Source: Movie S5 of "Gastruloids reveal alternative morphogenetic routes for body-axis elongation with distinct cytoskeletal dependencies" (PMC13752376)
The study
The authors grow gastruloids (aggregates of mouse embryonic stem cells that model posterior body-axis formation) either free-floating or attached to laminin-coated glass, and compare their shape, cell behaviour and response to cytoskeletal inhibitors.

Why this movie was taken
It is the untreated control for the analysis of cell division orientation; a companion movie shows a gastruloid treated with CK666, an Arp2/3 inhibitor. It shows, in one panel, the tip of a protrusion of a gastruloid on laminin, between day 4 and day 5. All cells carry GPI-GFP, which labels the plasma membrane (grey). Divisions were marked by hand: green circles are mother cells before division, orange triangles are daughter cells. All detected divisions are displayed together at the end, so that final overlay is a summary and not simultaneous events. Confocal imaging; the methods give 5 min steps for 12 h, but the printed counter reaches frame 168 (14 h at that step), so exact timing is unsure. The straight-edged brightness steps are probably image tile borders. Scale bar 100 µm.

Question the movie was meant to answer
Where do cells divide in the protrusion, and do the divisions have any preferred orientation relative to its long axis?

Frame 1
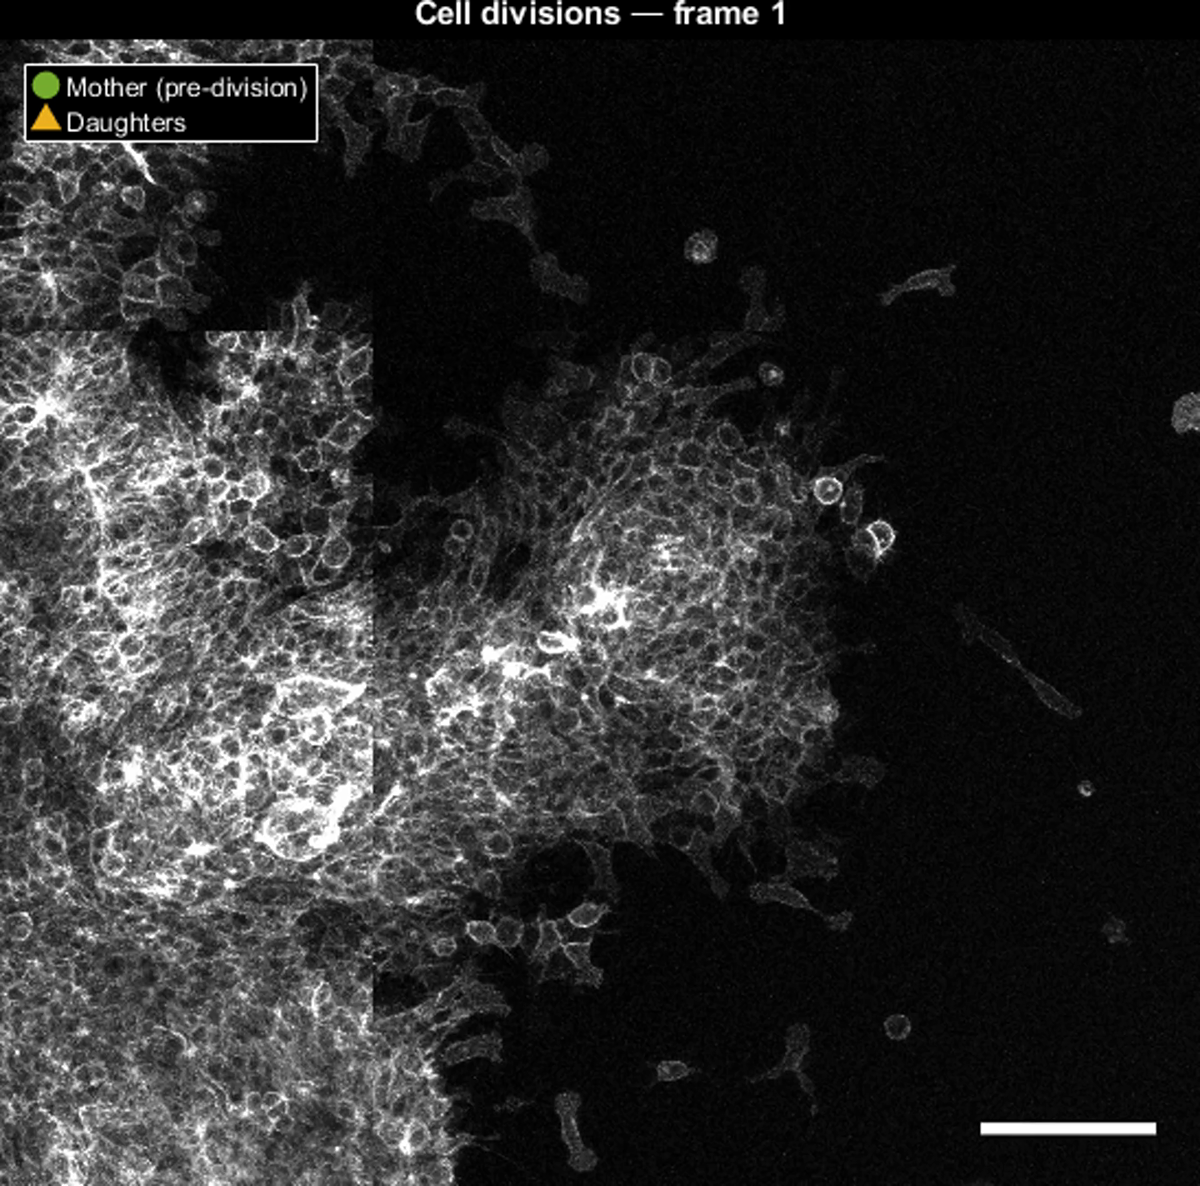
The gastruloid, an aggregate of mouse embryonic stem cells that models formation of the posterior body axis, has already pushed a blunt protrusion out over the laminin. Its tip is a crowded dome roughly 250 µm across, joined to the larger cell mass behind. GPI-GFP in the plasma membrane outlines small, tightly packed cells that remain in contact with their neighbours. At the flanks, cells spread onto the laminin with tapered extensions, and some sit alone, elongated and detached; these are probably migratory, mesenchymal-like cells, though no fate marker shows this. The intense membrane signal along the middle of the protrusion could be overlapping membranes or GPI-rich apical surfaces.

Such a tissue can lengthen by migration, cell rearrangement or growth. Division adds cells, but in other tissues it also elongates the axis directly when spindles align and daughters separate along it. Cell shape, tension and cortical cues commonly set that alignment, so the experiment asks where divisions occur and whether they favour the long axis; this untreated gastruloid is the baseline for Arp2/3 inhibition.

No division is marked yet. Several cells are round, as in mitosis, but the isolated round ones could equally be poorly attached or dying, so shape alone does not identify mothers.

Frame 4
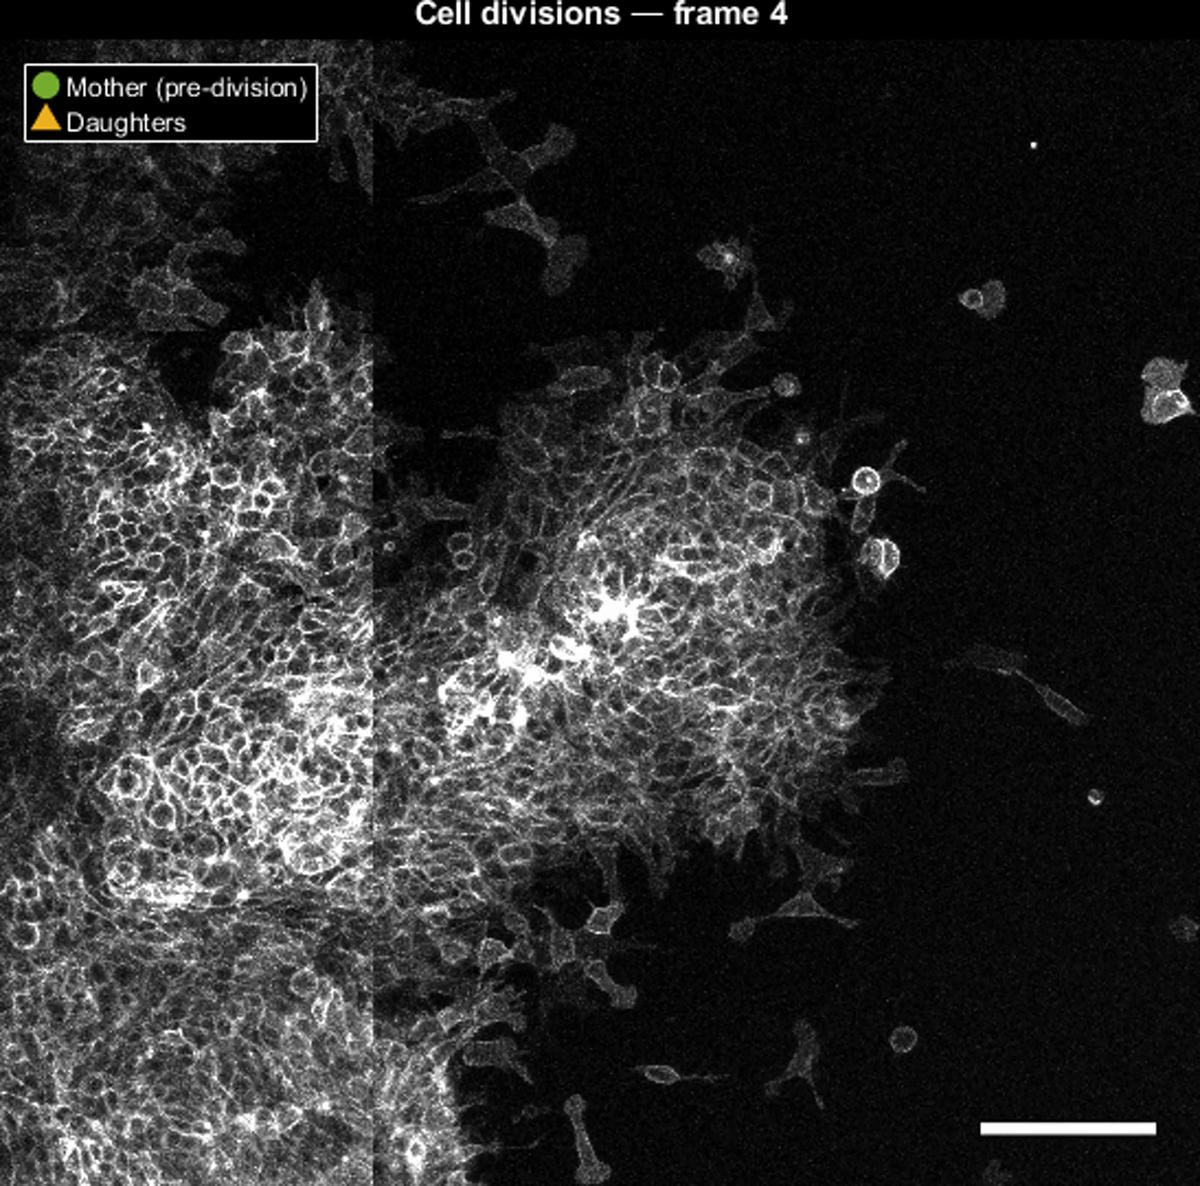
The protrusion's edge cells are remodelling their contacts with the laminin faster than its packed core changes. Cells along the tip and lower flank extend further outward, while the core barely moves once a shared drift of several µm, also seen in detached cells, is discounted. A round cell ahead of the tip moves beyond that drift and may be riding on a spread neighbour. An isolated round cell above the dome flattens and spreads, so it was viable and probably rounded only temporarily. Further out, an elongated cell abruptly becomes compact, through either tail retraction or entry into mitosis.

Beside the neck, one round cell gives way to a close pair that persists. This could be a division, but it is unmarked, and a neighbour entering the focal plane could look the same. Sharper cell outlines in the main mass probably reflect a focal change rather than rearrangement. No division is marked yet.

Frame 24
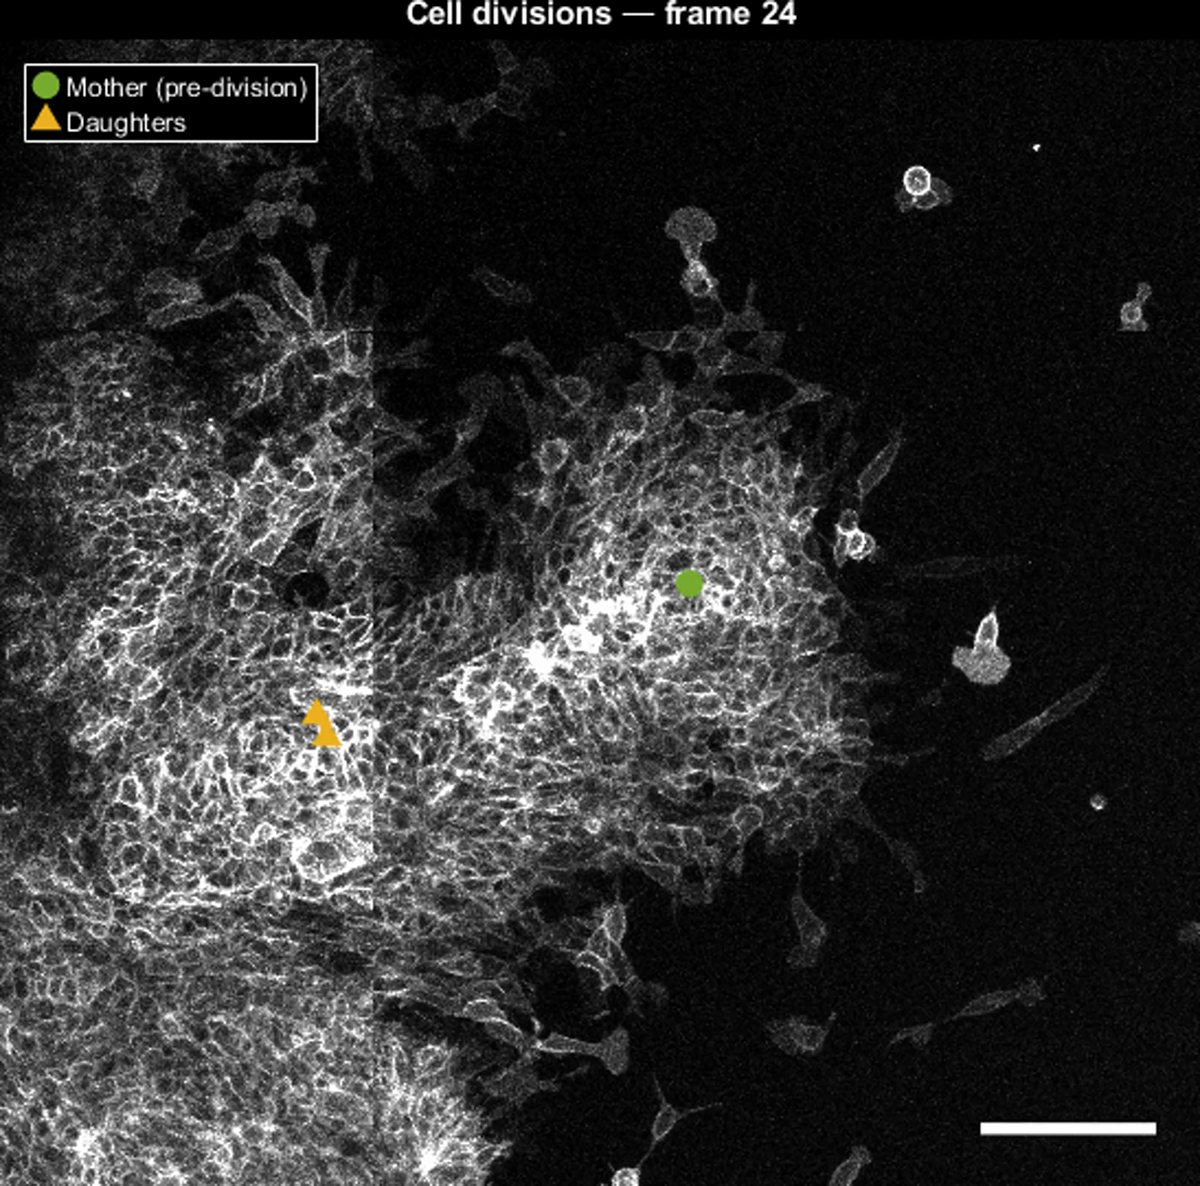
Cells are now dividing inside the packed tissue, in the dome, along the lower flank of the neck and in the mass behind, so the tip has no monopoly on proliferation. Seven daughter pairs have been marked, typically 10-14 µm apart. Two lie in the lower dome, two on the neck's lower flank and three in the main mass, and another mother is marked near the dome's midline. Only one pair lies within 30° of the protrusion's long axis (the line from neck to tip), while one in the dome and one in the main mass lie almost straight across it. Seven pairs are too few to show a preference, but they give no early sign of divisions lined up with the axis.

These divisions have not visibly lengthened the protrusion, whose front stays roughly in place. Flank cells do extend elongated processes onto the laminin, and others bridge the notch above the neck. One detached cell travels nearly 200 µm toward the tip with a broad leading edge, probably an actin-driven lamellipodium. The round cell ahead of the tip seems to travel outward with a spread partner. If it is the same cell, it has stayed round too long for ordinary mitosis.

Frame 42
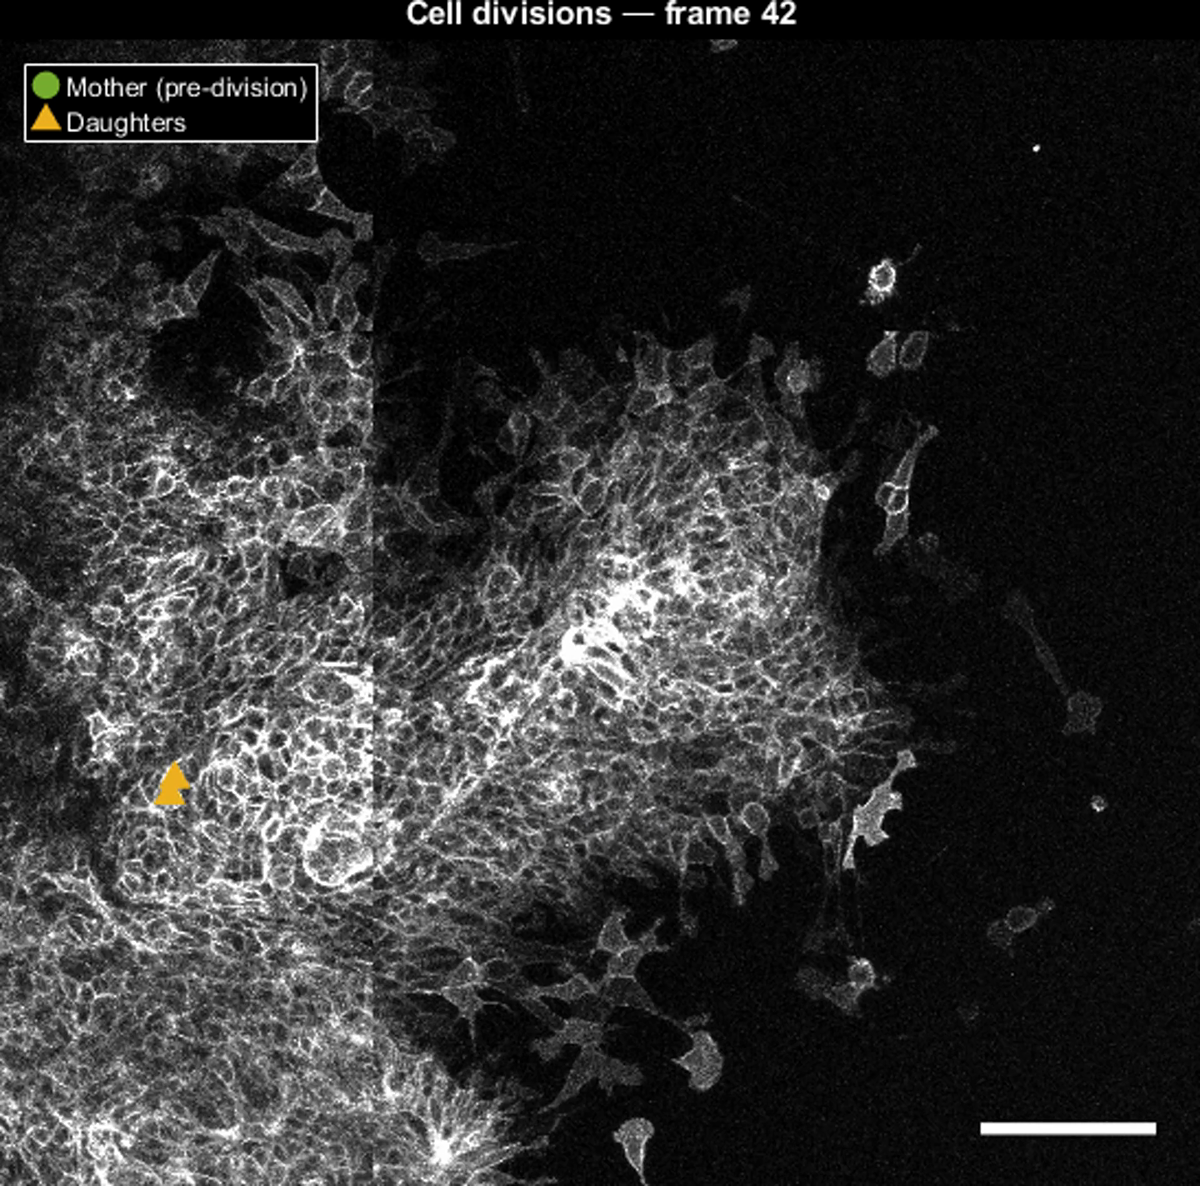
Divisions continue through the dome, neck and main mass, and those in the protrusion now lie nearer its long axis. Of seven new daughter pairs, two in the dome and two in the neck lie within about 25° of it, one almost exactly along it. Two more in the neck are at 35-45°, and one in the main mass is near 50°. Together with the earlier pairs, several of which were steep, this establishes neither alignment nor randomness, but new cells are clearly not confined to the tip.

The packed core creeps forward: its membrane-rich midline shifts by roughly 10-15 µm, most in the neck, while specks on the glass stay put. The lower corner of the tip advances too. Scattered divisions alone seem unlikely to drive this; collective movement or rearrangement could.

The detached cell with the broad leading edge crawls about 100 µm, then slows beside the lower flank, perhaps on contact. Another leaves the dome's upper edge behind a broad lamella, so single cells share no common direction. The wandering round cell turns back toward the dome, still accompanied by a spread partner, again arguing against mitosis. Close beside the dome, two or three small cells stay joined in a spindle-shaped chain, separated by bright cross-walls.

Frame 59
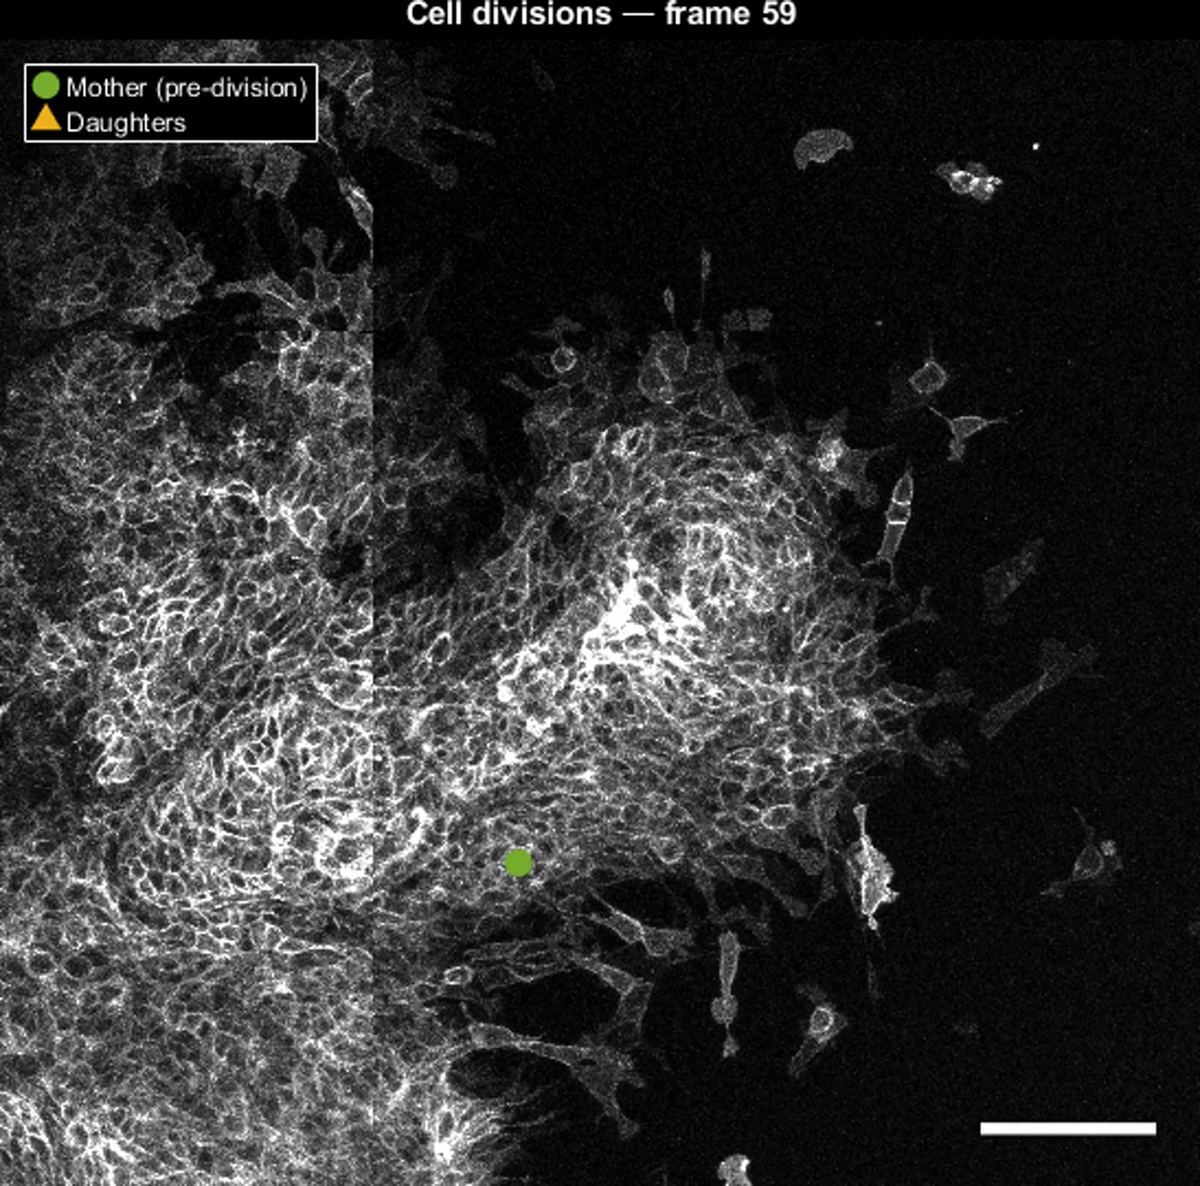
The dome and neck keep creeping forward while their few divisions show no shared direction. One marked mother at the base of the membrane-rich midline gives two daughters about 14 µm apart, separating at roughly 55-60° to the protrusion's long axis. Division there adds cells but would directly contribute more to width than length. Two neighbouring mothers in the main mass also divide, their daughters separating at about 40° and 55°. A mother on the neck's lower flank has not yet divided.

Meanwhile the dome's midline advances about 10 µm and the neck behind it rather more, and the midline splays from a narrow streak into a fan as the tip's edge cells spread outward. This fits cell rearrangement, with edge traction or a push from the faster neck, better than oriented division, though a focal shift could contribute to the splaying.

Below the neck, once compact or multipolar cells lengthen into strands over the laminin. The cell with the broad leading edge now stays beside the flank, extending one way and then another: it still protrudes but no longer holds one polarity, perhaps through contact with the tissue.

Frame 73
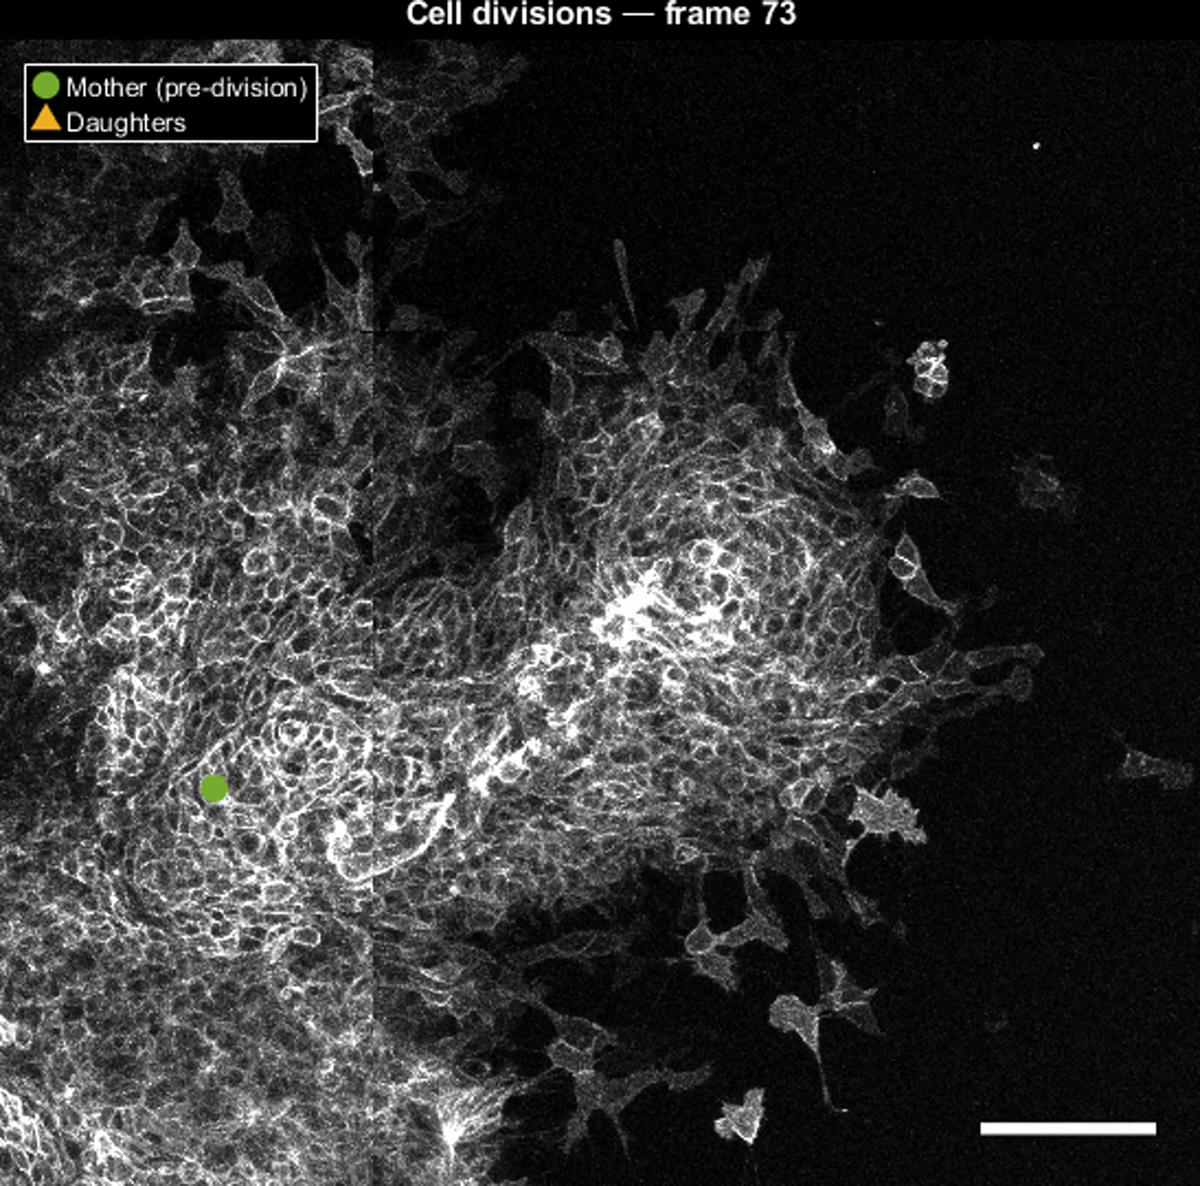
The protrusion is organising around a continuous internal interface, while its scattered divisions give no common direction. A membrane-rich line now runs from a curved contour in the main mass through the neck to the dome, and it has persisted over several frames. It may be a row of apposed apical surfaces around a slit-like lumen, since polarised epithelia enrich GPI-anchored proteins apically (PMC11106487); without a polarity marker, a tilt or focal change could also explain it. The core keeps creeping: the dome's midline gains a little under 10 µm and the neck about 15 µm. The fan in the dome has narrowed, so the earlier splaying is weaker evidence for rearrangement.

Beside the curved contour, one daughter pair separates at roughly 65-70° to the long axis. The mother on the neck's lower flank has given a pair at about 40°, and one beside the notch a pair at about 25°. A further mother is marked in the main mass, so division stays dispersed.

Edge cells keep pulling outward: two long processes project from the tip. Below the flank, strand cells break contacts and regroup, several sharing straight junctions; one such pair could be an unmarked division.

